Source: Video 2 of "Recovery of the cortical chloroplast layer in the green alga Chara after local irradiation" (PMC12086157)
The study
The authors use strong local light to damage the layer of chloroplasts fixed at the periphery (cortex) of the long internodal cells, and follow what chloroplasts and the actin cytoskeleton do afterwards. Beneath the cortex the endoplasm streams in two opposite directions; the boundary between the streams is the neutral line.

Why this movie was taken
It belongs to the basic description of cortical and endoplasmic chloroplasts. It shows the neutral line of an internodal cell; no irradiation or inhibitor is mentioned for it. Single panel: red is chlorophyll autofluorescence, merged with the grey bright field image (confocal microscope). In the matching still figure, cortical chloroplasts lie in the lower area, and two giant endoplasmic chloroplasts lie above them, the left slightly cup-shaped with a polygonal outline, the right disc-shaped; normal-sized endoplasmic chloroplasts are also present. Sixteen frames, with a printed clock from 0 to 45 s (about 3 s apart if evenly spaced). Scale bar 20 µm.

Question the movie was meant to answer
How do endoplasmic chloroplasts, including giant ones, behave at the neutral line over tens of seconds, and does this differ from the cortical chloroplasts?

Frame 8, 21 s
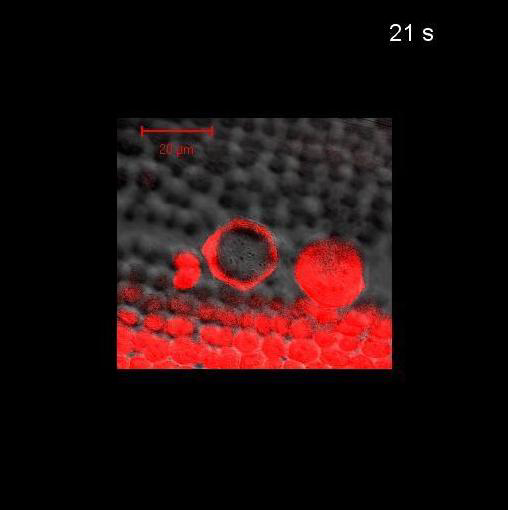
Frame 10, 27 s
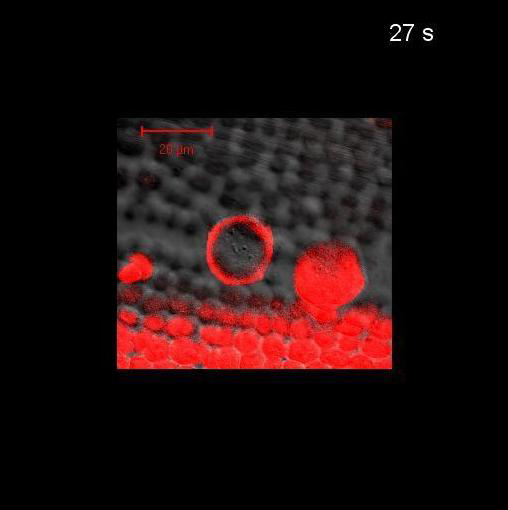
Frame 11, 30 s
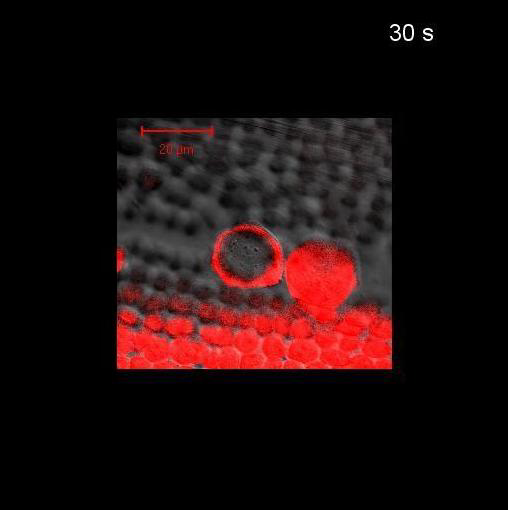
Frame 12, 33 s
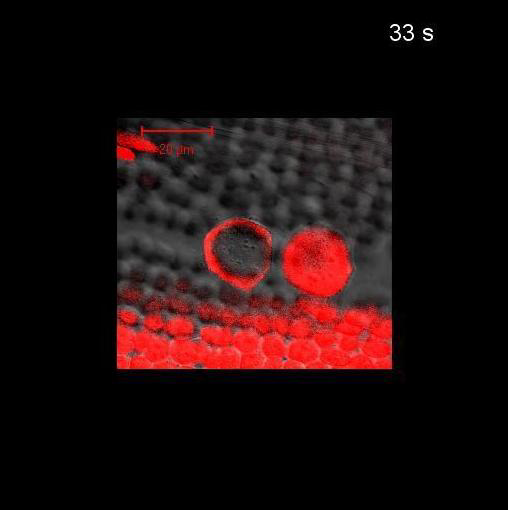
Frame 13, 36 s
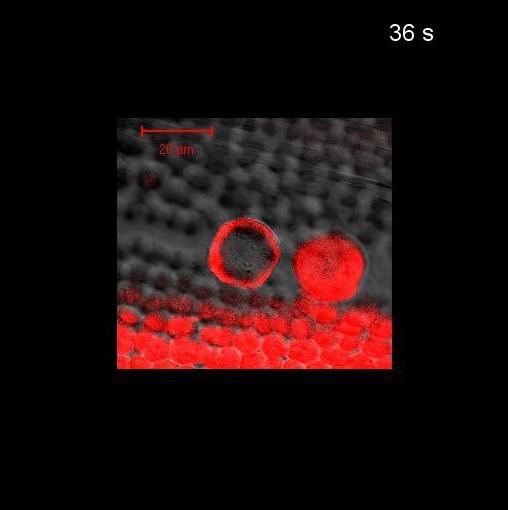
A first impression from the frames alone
The giants exchange sides of the neutral line as they meet, then part: a possible hydrodynamic 'swap'. Seen: the cup, slightly on the far side at 27 s, heads toward the disc and shifts about 1.5-2 µm nearer the in-focus cortex by 30 s. The disc, slightly on the near side, approaches until the gap is under 1 µm. By 33 s the disc has crossed about 3 µm to the far side and the cup is heading back; by 36 s the disc is heading back too. The notes record the meeting and parting but not the exchange of sides. Known: in fluid dynamics, particle pairs in confined shear at low Reynolds number can swap streamlines instead of passing. Inference: the cortex supplies confinement and the opposed streams supply shear, so encounters could turn giants back and keep them at the neutral line without adhesion. This is one event sampled every 3 s.

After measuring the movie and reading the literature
Two giant chloroplasts nearly touch without swapping sides
In the one close meeting filmed, two oversized chloroplasts between opposite streams in a giant algal cell drift together, almost touch and separate while one steps sideways by about 4 µm, but the other stays on the same side of the line between the streams in all 16 frames, so a fluid-driven exchange of lanes is not shown.

The tests that would decide the cause cannot be run: there is one encounter, sampled every 3 s in one optical plane, with no actin label and no measured stream profile. The testable part of the claim, an exchange of sides, came out against it.

In Chara internodal cells opposite streams of endoplasm meet at the neutral line, marked by missing cortical chloroplasts. Video 2 shows two giant plastids, each about 20 µm wide, lingering there. The first reader proposed that they swap sides as they meet.

The meeting is real (1 of 1). The stage does not drift, and repeated fits agree within a fraction of a pixel. The gap falls from 5.5 µm at 27 s to 0.7 at 30 s and reopens to 3.6 by 36 s. Between 30 and 33 s the disc steps 4.0 µm across the stream axis, three times its next largest step, and its slow leftward drift turns rightward.

With the giants masked out, the neutral line shows as a pale band at about 12-13 degrees. The cup stays on its far side in 16 of 16 frames. The disc touches the line at 30 s and then moves out to where it had been at 0 s, when the gap was 8.9 µm. Their relative order flips at 30-33 s but also at other times. Hence no exchange of sides is shown.

What moved the disc is open. Pooled motion is greatest around the encounter, rank 1 of 13 windows, but that window was picked afterwards, and step size is otherwise unrelated to gap. The cup's three clear reversals all fall at 27-33 s, which favours an interaction; three of the disc's four occur with the cup more than 12 µm away, which does not. After near-contact both giants move left together, then right together, so a simple push is not enough, and a shared stream disturbance is possible. In Video 1 one clump on the neutral line reverses without a comparable neighbour. Videos 3 and 5 hold no such encounter.

The authors describe the pair as rotating giants in stagnant endoplasm and attribute rotation of endoplasmic chloroplasts to actin rings. My best inference, about 40 percent, is self-rotating, lumpy bodies in brief contact; coincidence and a shared disturbance follow, with a hydrodynamic swap at about 8 percent.

The encounter is absent from the passages and figures I read, and searches found no report of paired giant chloroplasts meeting at a neutral line. What is left as new is one unexplained sideways step, of low interest.

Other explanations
1. Independent wandering plus coincidence, about 30%.
FOR: 3 of the disc's 4 clear axial reversals (both steps above 0.5 µm) occur at gaps above 12 µm; the disc was equally far over at 0 s; no step-gap relation; the Video 1 clump reverses without a comparable partner.
AGAINST: all 3 of the cup's clear axial reversals fall at 27, 30 and 33 s, and the disc's 4.0 µm cross-line step is three times the next.

2. Shared disturbance of the stream or a transient actin tether, about 20%.
FOR: both move in common left, then right, from 30 to 36 s; other plastids run through the far stream at 33 s; rings contacting subcortical bundles are shown in Figure 4J.
AGAINST: no actin label; outside the encounter the cross-line steps of the two are uncorrelated (rho about 0).

3. Hydrodynamic swap in confined shear, about 8%.
FOR: net 27-33 s cross-line displacement has opposite signs (+0.6 cup, -3.5 µm disc); the disc then drifts right, as a small plastid did on the upper side before returning left lower down, and it steps up, opposite to the downward step expected if the pair orbited with that shear (inference).
AGAINST: the cup stays on one side in 16 of 16 frames; the cross-line steps share a sign in both main intervals; the net is sixfold asymmetric; the cup does not leave leftward.

4. Stage drift or fitting artefact, under 2%.

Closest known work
Nearest, opened: PMC12086157 (source). Same: this pair, described as giant rotating chloroplasts in stagnant endoplasm at the neutral line. Left over: one near-contact with a 4 µm sideways step of the disc and a change in its drift.

PMC4590424 (opened in passages; physics of streaming): neutral lines marked by missing chloroplasts, shear, hydrodynamic interactions in models; no chloroplast pair encounter in those passages.

PMC4690613 (opened in passages): velocity profile in Nitella; no neutral-line encounter found.

PMC13680970 (opened in passages): indirect organelle-organelle and flow effects in tobacco leaf cells; population statistics, not collisions.

Wasteneys 1996 and Jarosch 1956 are known only through the source's citations. Three searches for swapping trajectories returned no matching paper, so that physics remains a lead, not a checked source.

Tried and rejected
- Hole-based segmentation of the cup failed in most frames; a first fit crashed on wrong seeds.
- Cup rotation by angular profile was unreliable.
- Raw sign-change counts (8 of 14 axial for each giant) included steps near zero; with a 0.5 µm floor they fall to 3 (cup) and 4 (disc), and the cup's 3 are all in the encounter window. My first statement that both giants often reverse far from contact is withdrawn for the cup.
- The Video 1 clump was first tracked onto a static feature, then in a crop that clipped it; a wider crop replaced both.
- Disc axial velocity versus cross-line position: rho -0.57 to -0.63 with the encounter, -0.45 with p 0.14 without it; not used as proof of passive shear transport.
- Step size versus gap: no relation.
- Needed but impossible here: many encounters, faster z-stacks, actin label, comparison with a two-particle simulation in a measured stream profile.

